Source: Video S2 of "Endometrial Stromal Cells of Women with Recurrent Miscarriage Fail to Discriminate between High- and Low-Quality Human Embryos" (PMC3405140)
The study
The authors grow human endometrial stromal cells from women with recurrent miscarriage and from fertile controls, decidualize them in culture (8-Br-cAMP plus medroxyprogesterone acetate, 5 days), scratch a cell-free strip (the "migration zone") in the confluent monolayer with a pipette tip, and measure cell migration with a trophoblast spheroid, a high-quality embryo, a low-quality embryo or nothing placed in the strip.

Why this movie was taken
It is the time-lapse example of the embryo assay. The stromal cells are from a woman with recurrent miscarriage; they form the monolayers above and below the strip. The round object in the strip is a human day 5 blastocyst that had three pronuclei (3PN) on day 1, classed by the authors as low-quality. Single-panel, greyscale transmitted-light view (the paper describes phase contrast for this assay); no fluorescent markers. The recording covers about 18 h in 74 frames, so roughly 15 min per frame if evenly spaced. No clock or scale bar is printed.

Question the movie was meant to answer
How do the stromal cells and the embryo behave over time when the embryo is placed in the cell-free strip?

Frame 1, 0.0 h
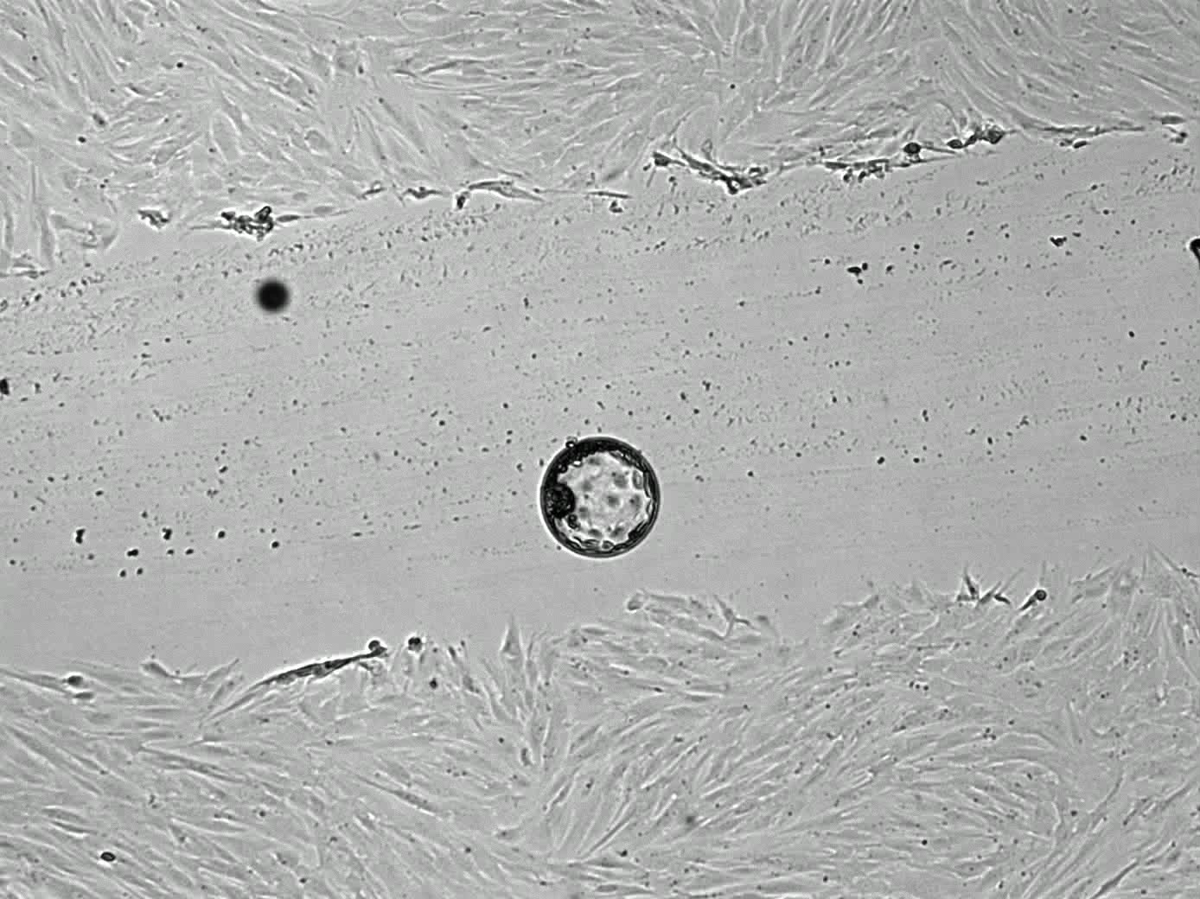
Two maternal sheets of endometrial stromal cells face each other across a wound, with a human blastocyst lying between them. In the uterus, stromal cells decidualize under progesterone and rising cAMP, and other work shows that they then move around the implanting embryo and help enclose it. The scratch gives them free space and removes contact with neighbours, so they should migrate inward anyway. What the experiment probes is whether this abnormally fertilized 3PN embryo changes that movement when the cells come from a woman with recurrent miscarriage.

Migration has barely begun. The stromal cells are still packed into swirling, aligned bundles and remain largely spindle-shaped despite the hormone treatment. The upper margin carries dark, torn or rolled-up cells from the scratch, while a few cells along the lower margin already point into the gap. The strip holds only scattered remnants, probably cell fragments and matrix left by the tip.

The blastocyst is expanded: flattened trophectoderm cells line a large fluid-filled cavity, and the dark clump against one wall is probably the inner cell mass. That expansion implies a sealed epithelium still pumping fluid, so low quality here does not mean collapsed. It sits nearer the lower sheet, and no stromal cell touches it yet.

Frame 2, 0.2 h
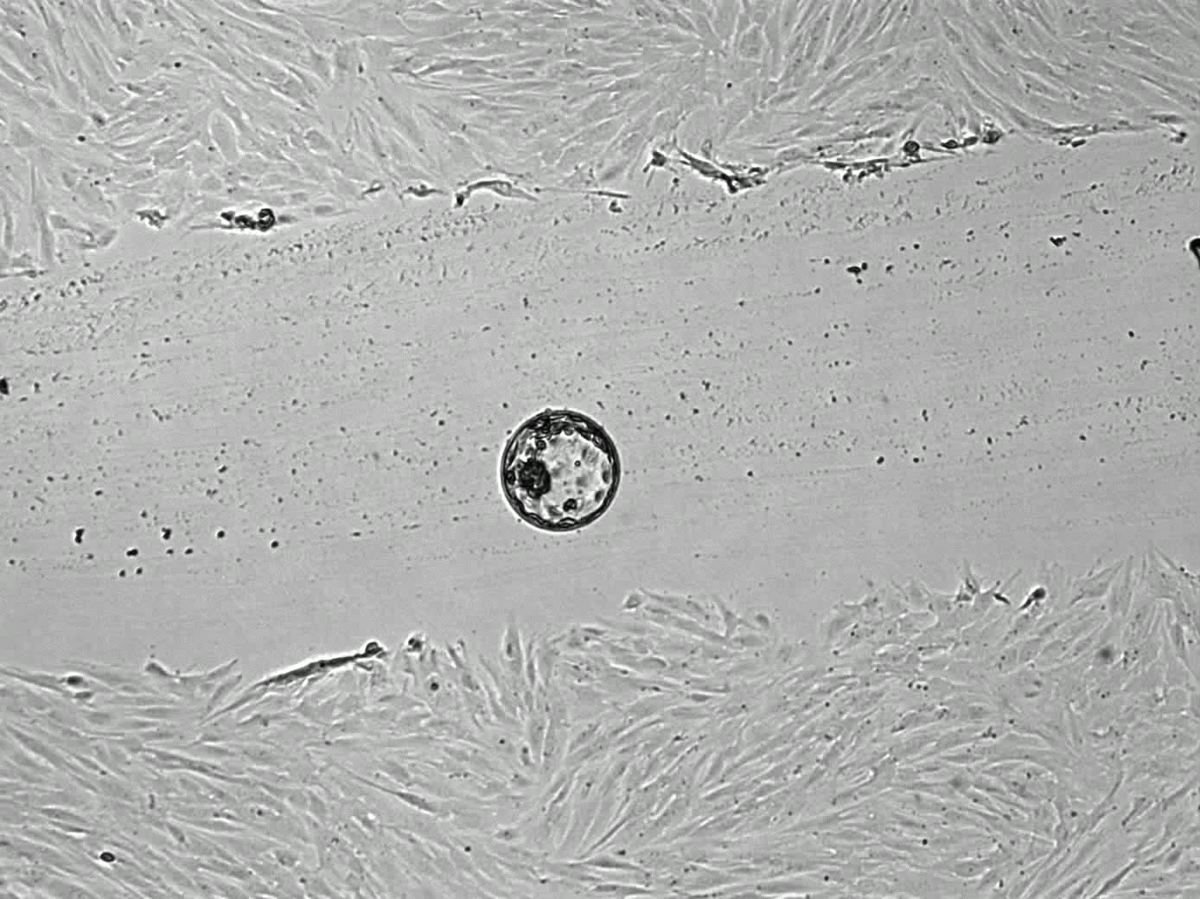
The blastocyst has not attached. It has been carried about two fifths of its diameter, mostly along the wound and partly away from the lower sheet, and it has probably rolled as well: the presumed inner cell mass, seen against the wall before, now lies inside the outline, and other cell clumps have come into view. An embryo has no means of crawling this far in one frame interval, so settling or currents in the medium probably carried it, and a floating particle left the strip over the same interval. A change of focus could explain part of the altered interior, but not the displacement.

The blastocyst keeps its diameter and open cavity, so its trophectoderm is still holding fluid. Neither stromal margin has measurably advanced. Cells at the lower edge changed their tips only slightly, as expected so soon after wounding, while they are still reorganizing actin and forming new adhesions. The embryo's movement therefore says nothing yet about attraction or repulsion between it and the stroma.

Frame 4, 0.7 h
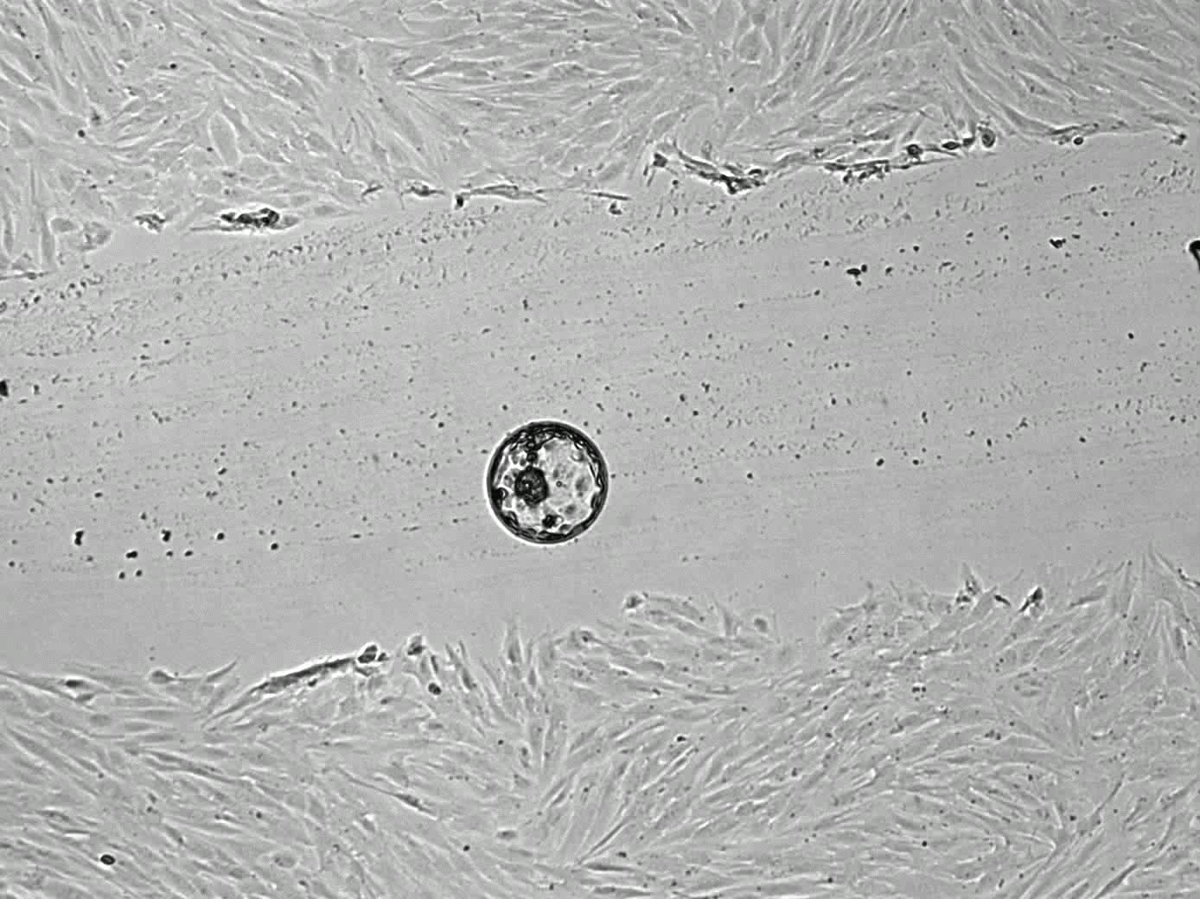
The blastocyst is still loose and rolling. It has shifted by only about an eighth of its diameter over two frames, farther along the wound in the same direction as before and slightly back toward the lower sheet, so it is slowing as if settling. Inside it, the presumed inner cell mass has moved away from the wall while other cell clumps shifted the opposite way, as expected if the near and far walls of a transparent sphere turn together. That favours rolling over a focus change. The trophectoderm still encloses an open cavity with at most a 1–2% gain in diameter, so the barrier is holding.

The stroma is settling after the wound rather than migrating. At the upper margin, an arched strip of cells has flattened down and two rounded cells now look longer and lower, probably re-spreading, though damaged cells could also simply be collapsing. Cells at the lower margin have changed shape slightly, but neither front has advanced and none touches the embryo. There is no sign of a directed response to it yet.

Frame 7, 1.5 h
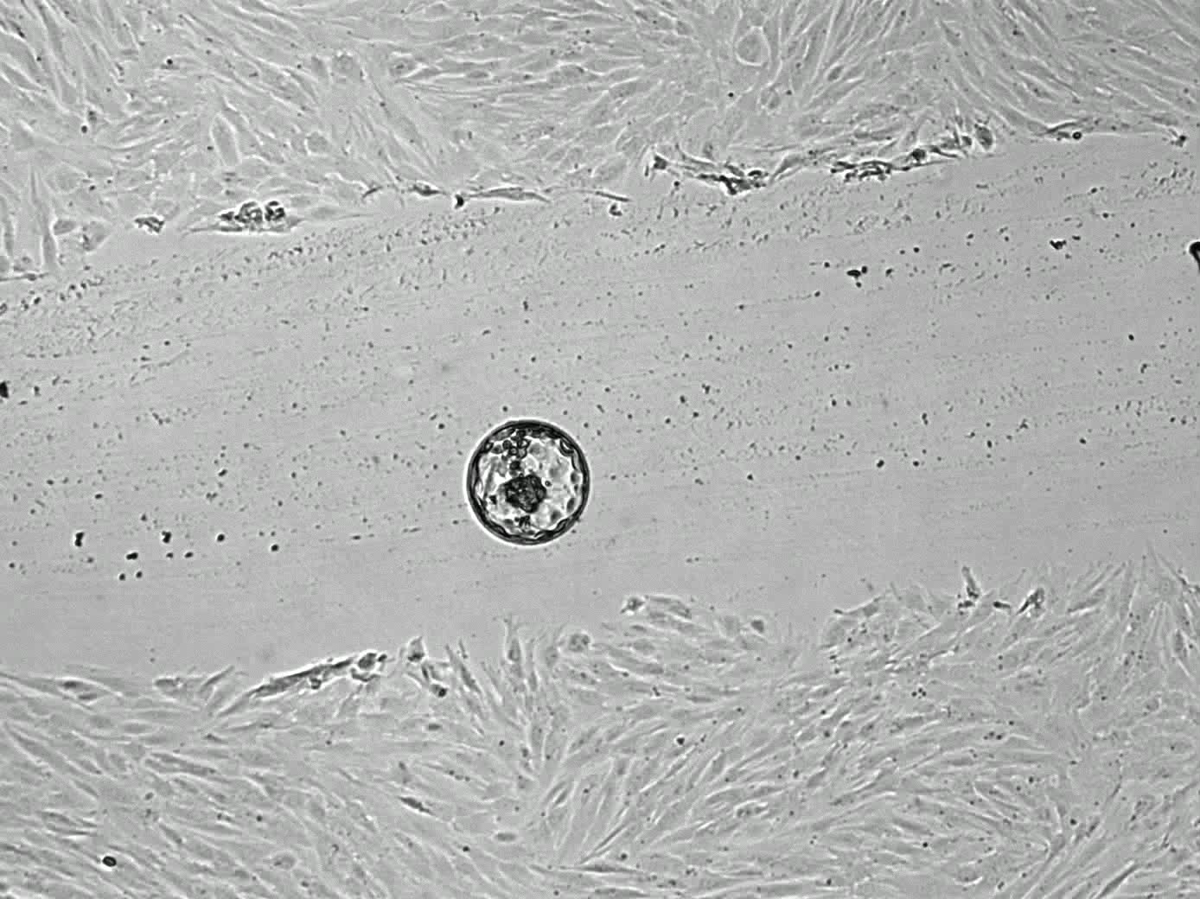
The blastocyst is still unattached and is rolling along the wound rather than toward either sheet. It has travelled about a sixth of its diameter, mostly in the second half of the interval, so my earlier idea that it was slowing to a stop looks wrong. The presumed inner cell mass shifts across the cavity against the direction of travel and stays almost still relative to the dish, as expected if it lies on the lower wall, near the point of contact. It also looks broader and more lobed, probably because it is seen more face-on. The cavity stays open, and any gain in diameter is near the measurement limit.

The stromal sheets remain in a lag phase. A few cells at the lower margin extend slightly longer, finer tips into the gap, probably early protrusions, but neither front has advanced. Damaged cells at the upper margin have separated into rounded bodies, suggesting blebbing or death, though detachment is possible.

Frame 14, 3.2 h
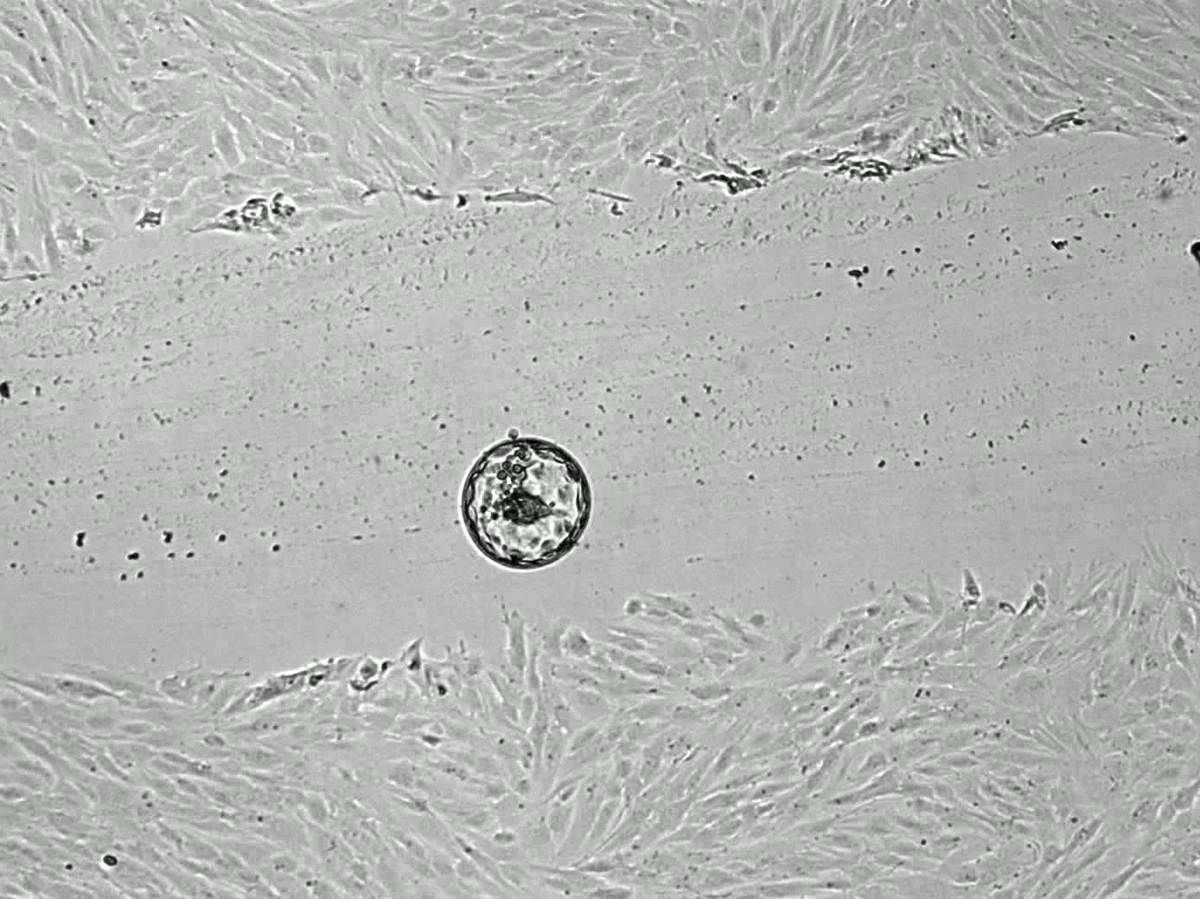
The blastocyst is still expanding. Its diameter has grown by about 5%, roughly 15% in volume if it is spherical. The trophectoderm probably drives this by pumping sodium into the cavity so that water follows, while tight junctions hold the fluid in.

A small rounded body that shows at its outer edge from about 2.7 h, on the side facing the upper sheet, is poor evidence of hatching. By 3.2 h it lies over a speck that was already on the dish at 0.0 h, before the embryo drifted across it. It is probably debris being uncovered, perhaps joined by material from the embryo's surface, rather than a trophectoderm bleb pushing through the zona pellucida.

The presumed inner cell mass changes from compact to angular with a tapered extension, perhaps stretched by the expanding wall, or simply seen from another angle.

The embryo slips slightly farther along the wound, then drifts about a sixth of its diameter toward the lower sheet, so it is not firmly attached. The lower-edge cells are re-spreading, some with sharper tips, but neither front has clearly advanced.

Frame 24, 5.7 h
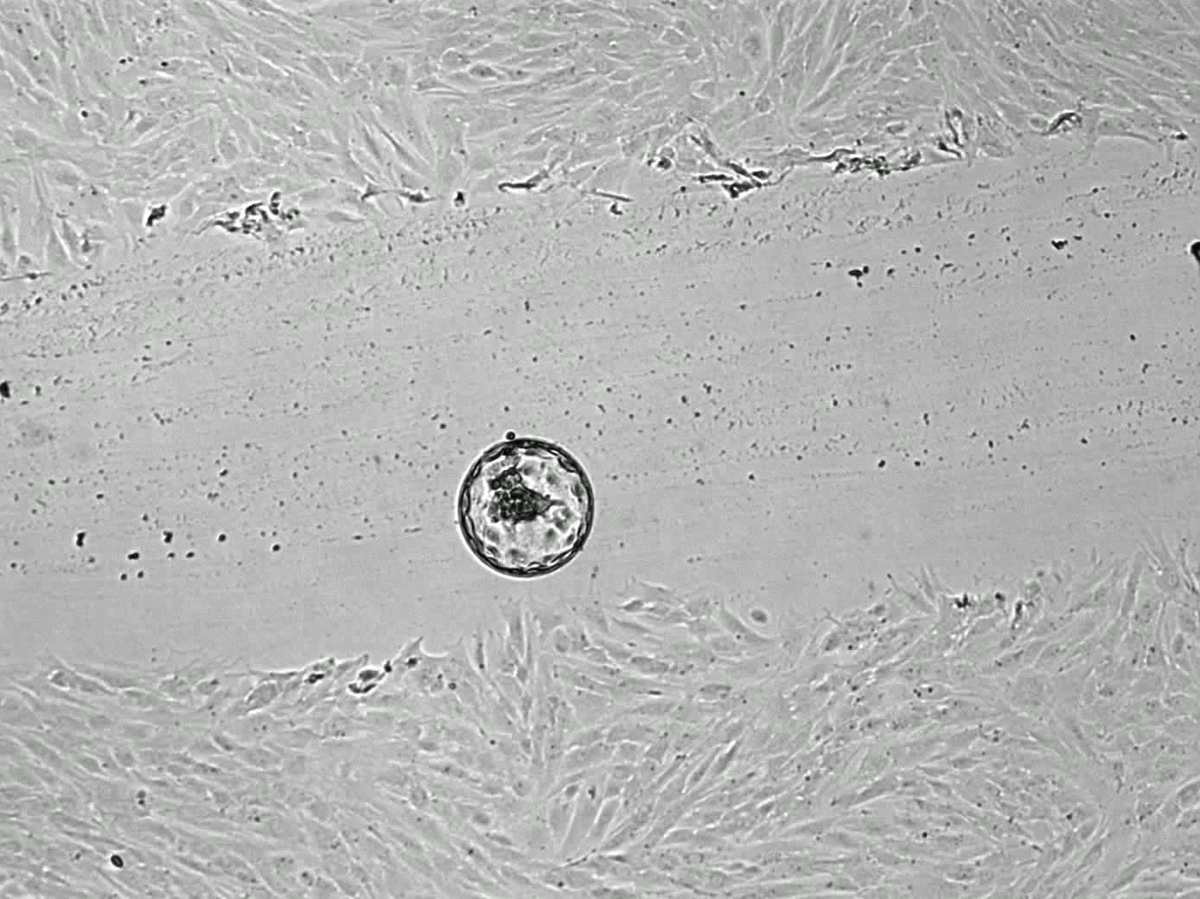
The lower stromal sheet is now leaving its lag phase. Beneath the embryo and to one side, edge cells have lengthened into a fan of fine processes pointing into the gap, and the front has crept forward slightly, probably by actin-driven protrusion into free space. The upper front has barely moved: at most a few faint processes reach just past its damaged rim. There, an isolated spindle-shaped cell bends and is drawn back toward the sheet, perhaps re-attaching to its neighbours, or contracting as it loses its grip.

The blastocyst gains about another 5–6% in diameter, so its trophectoderm is still pumping and sealed. After a small early shift it stays nearly in place, perhaps better settled, though attachment is unproven. The gap to the stroma narrows through cell advance, embryo expansion and that shift, so it is not evidence of attraction.

The outer body darkens but keeps its place on the dish while the embryo first shifts away from it and then swells back against it. It is therefore debris resting on the substrate, not part of a hatching embryo. Inside, small rounded cells come to overlap the presumed inner cell mass, either by gathering there or through slight rotation.

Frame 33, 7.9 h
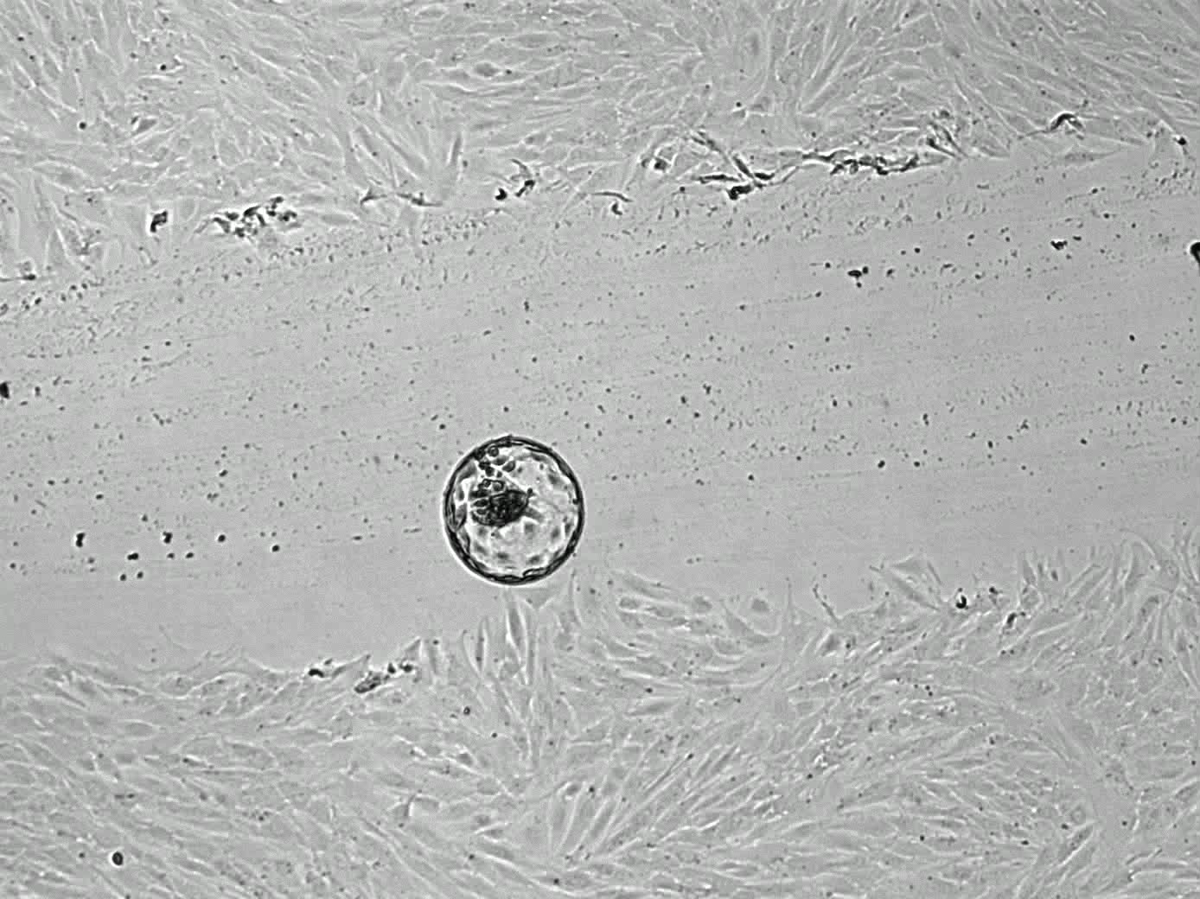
The lower stromal sheet has reached the embryo's margin, and the upper sheet has begun to move too. Beneath the blastocyst, edge cells lengthen and one spreads a broad, thin web between pointed tips, probably an actin-driven lamella, until by 7.9 h its processes meet or pass under the embryo's outline. A transmitted view cannot separate true contact from overlap below a sphere. Across the gap, a pale, thin process slips past the damaged rim from about 7 h and by 7.9 h extends roughly a third of an embryo diameter onto the bare dish, although some damaged cells beside it shorten and curl. Cells well to the side of the embryo also push outward, so free space may suffice to explain both advances.

The blastocyst gains about 5% in diameter, so its trophectoderm remains sealed and pumping. It drifts slightly one way along the wound until 6.9 h, then about an eighth of its diameter back, mostly after 7.4 h, which argues against my suggestion that it had settled firmly. The debris on the dish is nudged a little as the embryo swells against it, then disappears beneath its outline in that last step. Small rounded cells now separate from the presumed inner cell mass, perhaps loosening as the wall stretches, or simply exposed by the roll.

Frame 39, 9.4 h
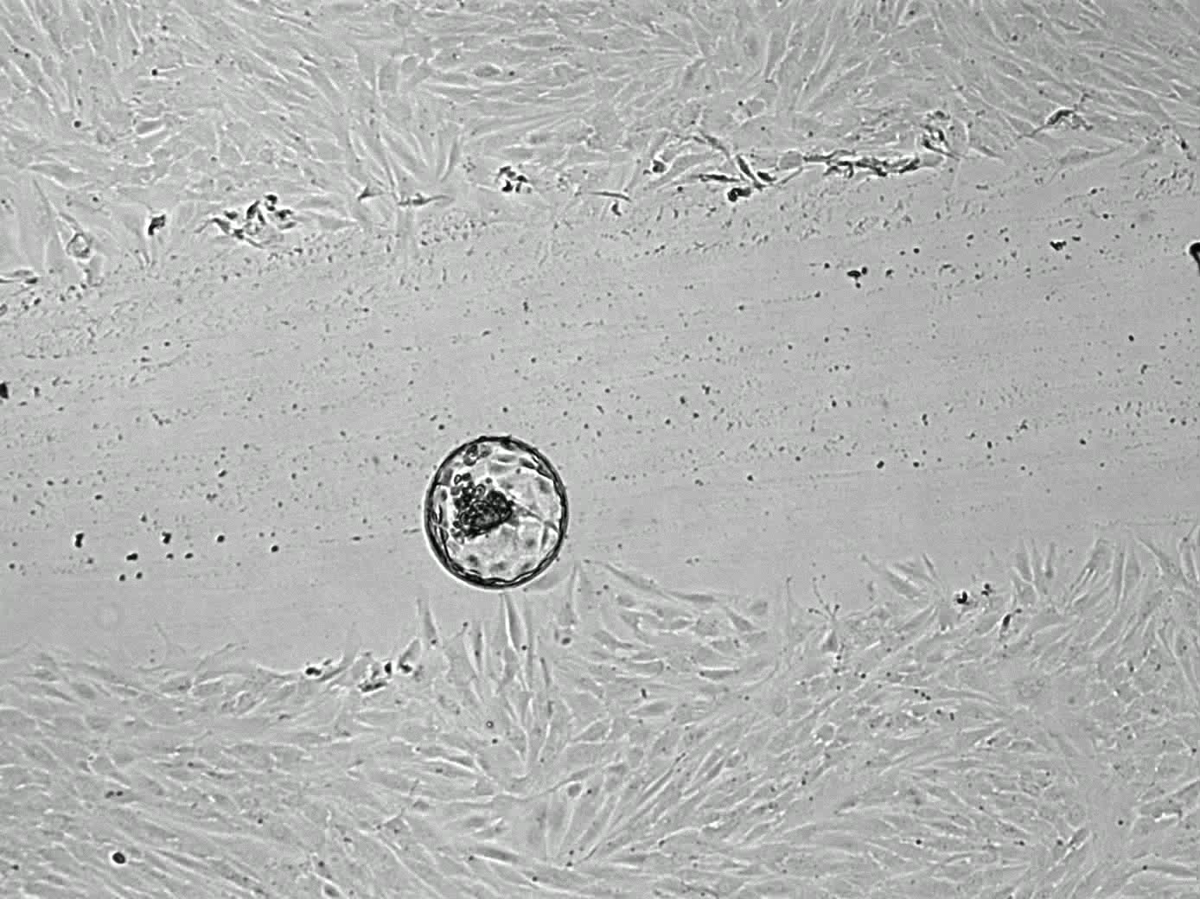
The lower stromal sheet is migrating as individual leader cells rather than as an even front. Ahead of the embryo's drift, a cell beside the scratch debris drives a pointed process into open space, gaining about a quarter of an embryo diameter, mostly by 8.6 h. On the trailing side, the thin lamella persists and still meets the embryo's outline. Cells farther along the margin also point into the gap, so free space remains a sufficient cue. The upper sheet advances in the same way: the pale process opposite the embryo becomes a pair and gains about another tenth of an embryo diameter, and others start to cross the rim far from the embryo on both sides.

The blastocyst creeps steadily along the wound by about an eighth of its diameter, so any stromal contact is not holding it fixed. Its inner clump now travels with it, suggesting gliding or only slight rolling. Slow currents could explain this, and weak pushing by the stroma is possible.

The embryo enlarges only 2–3%, so its barrier holds. The presumed inner cell mass becomes more granular and gains rounded bodies on one side, probably through cell loosening or fragmentation, though a changed viewing angle could contribute.

